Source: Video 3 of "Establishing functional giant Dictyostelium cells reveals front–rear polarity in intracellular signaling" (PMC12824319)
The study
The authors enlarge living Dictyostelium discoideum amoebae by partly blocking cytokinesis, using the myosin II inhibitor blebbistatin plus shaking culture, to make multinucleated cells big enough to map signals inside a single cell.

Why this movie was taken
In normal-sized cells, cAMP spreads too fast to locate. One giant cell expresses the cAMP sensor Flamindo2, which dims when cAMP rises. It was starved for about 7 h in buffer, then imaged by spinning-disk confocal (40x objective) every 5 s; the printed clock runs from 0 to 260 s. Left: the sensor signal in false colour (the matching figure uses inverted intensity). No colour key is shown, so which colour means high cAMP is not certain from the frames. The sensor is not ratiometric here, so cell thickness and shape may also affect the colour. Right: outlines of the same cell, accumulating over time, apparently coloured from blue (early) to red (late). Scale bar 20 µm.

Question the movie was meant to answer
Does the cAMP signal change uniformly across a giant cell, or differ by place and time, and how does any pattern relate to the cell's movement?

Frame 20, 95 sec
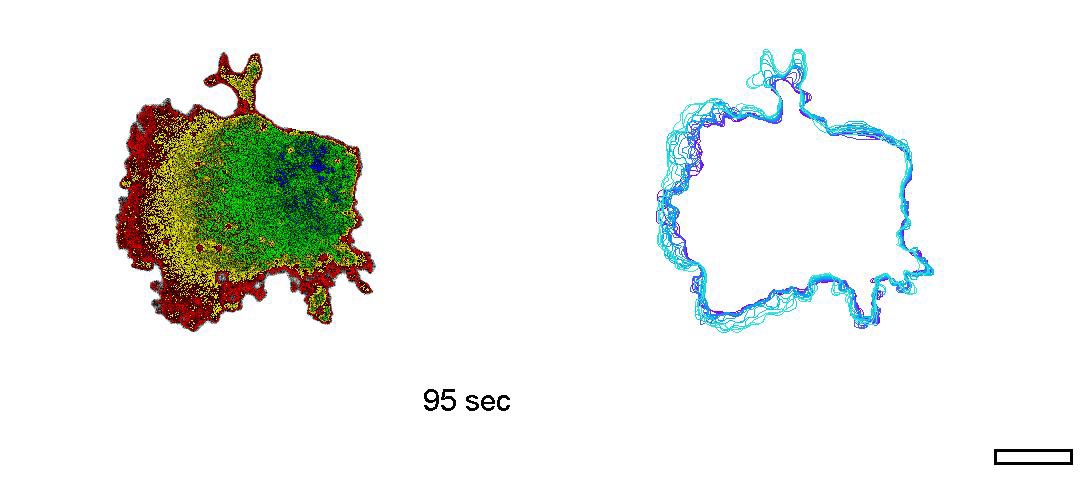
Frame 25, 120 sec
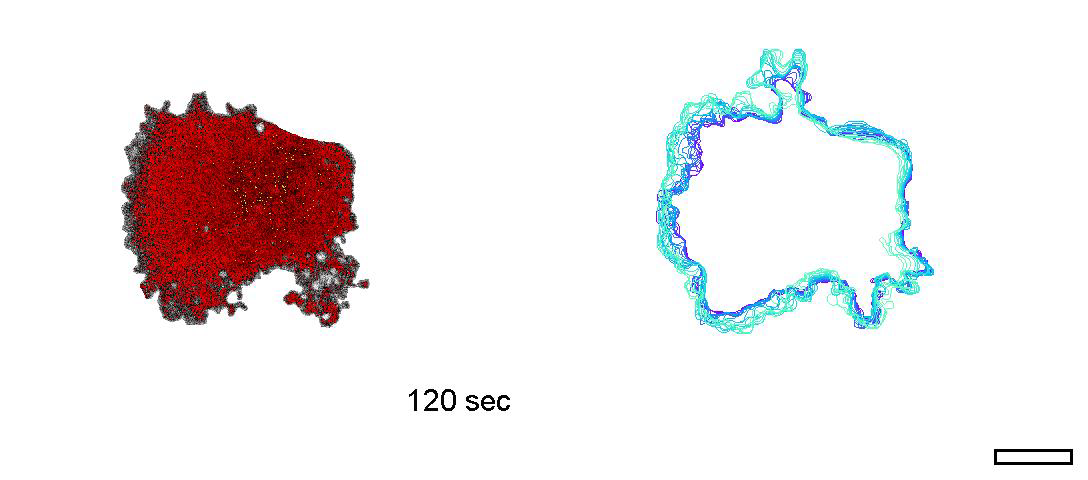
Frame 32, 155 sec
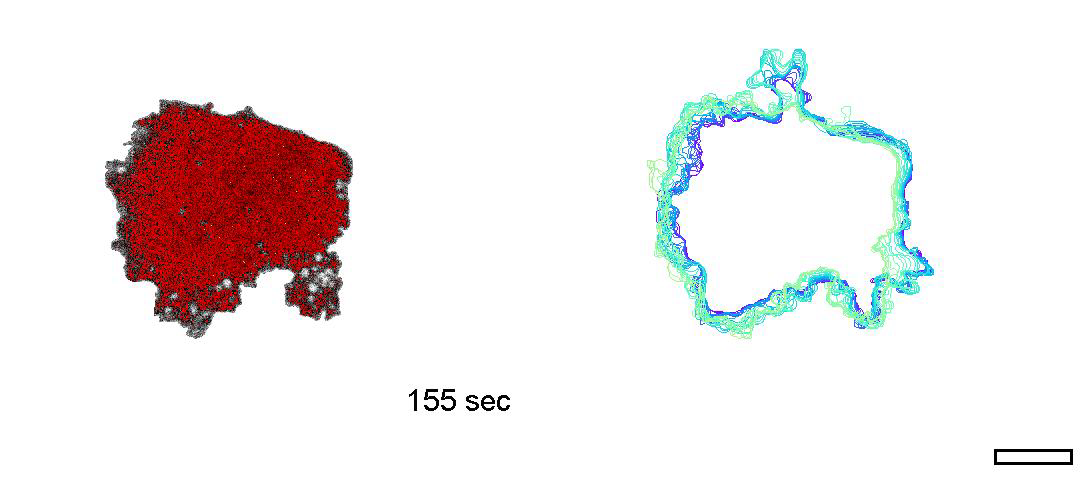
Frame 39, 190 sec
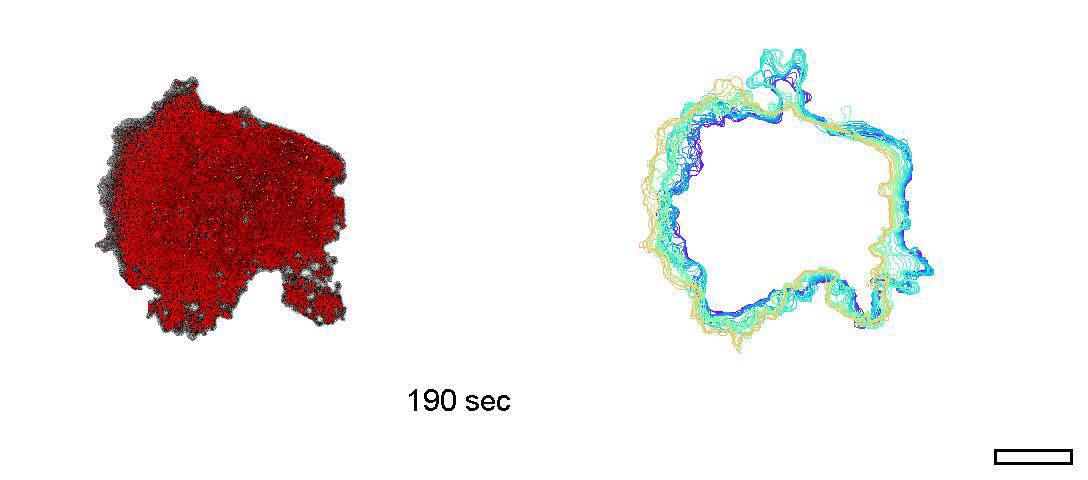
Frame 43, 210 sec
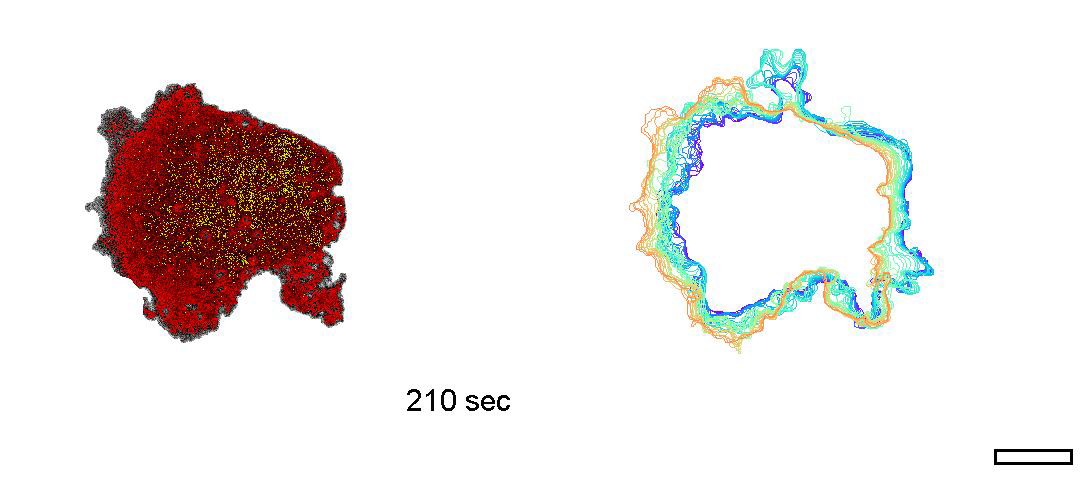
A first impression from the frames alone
The side that raises cAMP last starts to lose it first, so the pulse is longer at the future front. Frames: the far half dims about 11-14 s after the flank, yet it reaches half recovery about 3-4 s before it. Taken together, the high-cAMP period is about 14-18 s longer on the flank. Inference: a fixed-duration response triggered by a passing wave should recover in the order it rose, and this does not. Adaptation or breakdown may be timed globally, synthesis may last longer at the flank, or the flank may peak higher and take longer to fall through the sensor's range. A front-to-rear difference in pulse duration could carry polarity information even when plateau cAMP looks even. The 3-4 s part is below the 5 s frame interval and is the weaker half of the claim.

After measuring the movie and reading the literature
Front of one giant amoeba keeps cAMP high longer
In this one giant crawling amoeba the signal molecule cAMP rises first at the front but falls about 2 seconds earlier at the rear, so it stays high roughly 8-15 seconds longer at the front; the source paper already reports and plots both orders, and they do not hold in every cell.

A starving Dictyostelium cell relays pulses of cAMP. In this giant cell the pulse begins on the left, the side that later advances, crosses to the right, and ends slightly earlier on the right. The first reader inferred a longer pulse at the future front. For this cell that is correct, but it is the source paper's own result, and the cause is untested.

I decoded the colour bands and fitted rise and fall by region. Following the cell, the front rises 12.5 s earlier and falls 2.3 s later than the rear, so the pulse is 14.9 s longer in front; with fixed image positions the difference is 8.0 s. Over 40 tiles, rise and fall times are anticorrelated (r about -0.8), so recovery does not replay the rise.

Several measurements weaken the claim. Nearly all the difference comes from the staggered rise. The fall lag is about 2 s rather than 3-4 s, below the frame interval, and vanishes at a fixed colour threshold in the image frame. Fall slopes did not differ. The display clips the plateau, so a higher front peak cannot be tested.

The paper states that cAMP fell from rear to front in this cell, shows it in a kymograph and plots both pulses. Its Table S1 times give a 15.3 s longer front pulse by subtraction. All six tabulated cells have the same sign; three are ratiometric, with the rear falling 12-21 s earlier.

It is not universal. In the Video 4 cell, none of four pulses shows opposite order (r = 0.08 to 0.66); the paper reports this cell too. In the pipette cell of Video 9 the early-rising third falls about 10 s later than the late-rising third, but the relation is weak (r = -0.28), and the long-pulse side is the trailing one by the paper's arrow. So in the other two cells opened, the longer pulse lies at the moving front in neither.

The best explanation is synthesis started where the stimulus arrives, with clearance biased to the rear. The authors infer vesicle uptake or secretion from vesicle location; a rear-release model through the contractile vacuole already exists. A globally timed shutdown, longer synthesis at the stimulated side, or a higher front peak remain possible. The idea that duration carries polarity information is untested. What remains is a rewording of published measurements, so I score it low.

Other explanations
1. Near-synchronous, globally timed shutdown plus delayed rise (about 0.3 for this cell): for, fall lag only about 2 s, absent at a fixed threshold in the image frame, fall slopes equal; against, 12-21 s lags in three ratiometric cells.
2. Thickness, advancing thin front or non-ratiometric display (about 0.2 for the 2 s fall order here, below 0.05 for the larger effect): for, fixed-threshold result depends on the frame; against, ratiometric cells.
3. Higher front peak, so longer above the sensor's half-range (about 0.2, can coexist): untestable here because the plateau is clipped; the paper normalises each trace to its own maximum.
4. Longer synthesis at the stimulated side (about 0.25): fits Video 9, where the long-pulse side is the early-rising side although it trails; not measured.
5. Passing external wave with a fixed-duration response: rejected for this cell (r about -0.8); it remains possible for the Video 4 cell (r = +0.66).

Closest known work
PMC12824319 (opened; the source): same cell, same two orders, near-identical times; nothing is left as new except the word 'duration'. PMC9344532 (passages opened): review proposing cAMP entry into the contractile vacuole network via AbcC8 and release at the rear; bears on mechanism, no within-cell pulse timing in the passages read. PMC11988041 (passages opened): review of Dictyostelium phosphodiesterases including RegA; no within-cell cAMP timing in the passages read. PMC5445419 (not opened, abstract only): rear adenylyl cyclase transport and mRNA. PMC6478855 (not opened, abstract only): tissue-level cAMP waves.

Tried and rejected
Image-fixed versus centroid frames and fixed thresholds versus fits: at a fixed threshold the fall order vanishes in the image frame. Strip bootstrap: fall lag positive but small; fall slopes equal. Outermost boxes dropped. Videos 4-7: orders not opposite. My first by-eye reading that Video 9 simply repeats the pattern was narrowed after measurement (r = -0.28) and after seeing the movement arrow. The Video 9 level is taken from hue and is approximate. Five literature searches returned no other paper measuring front versus rear cAMP pulse duration within a cell. Not possible here: peak height (clipped), ratiometric check of this cell, mutants.

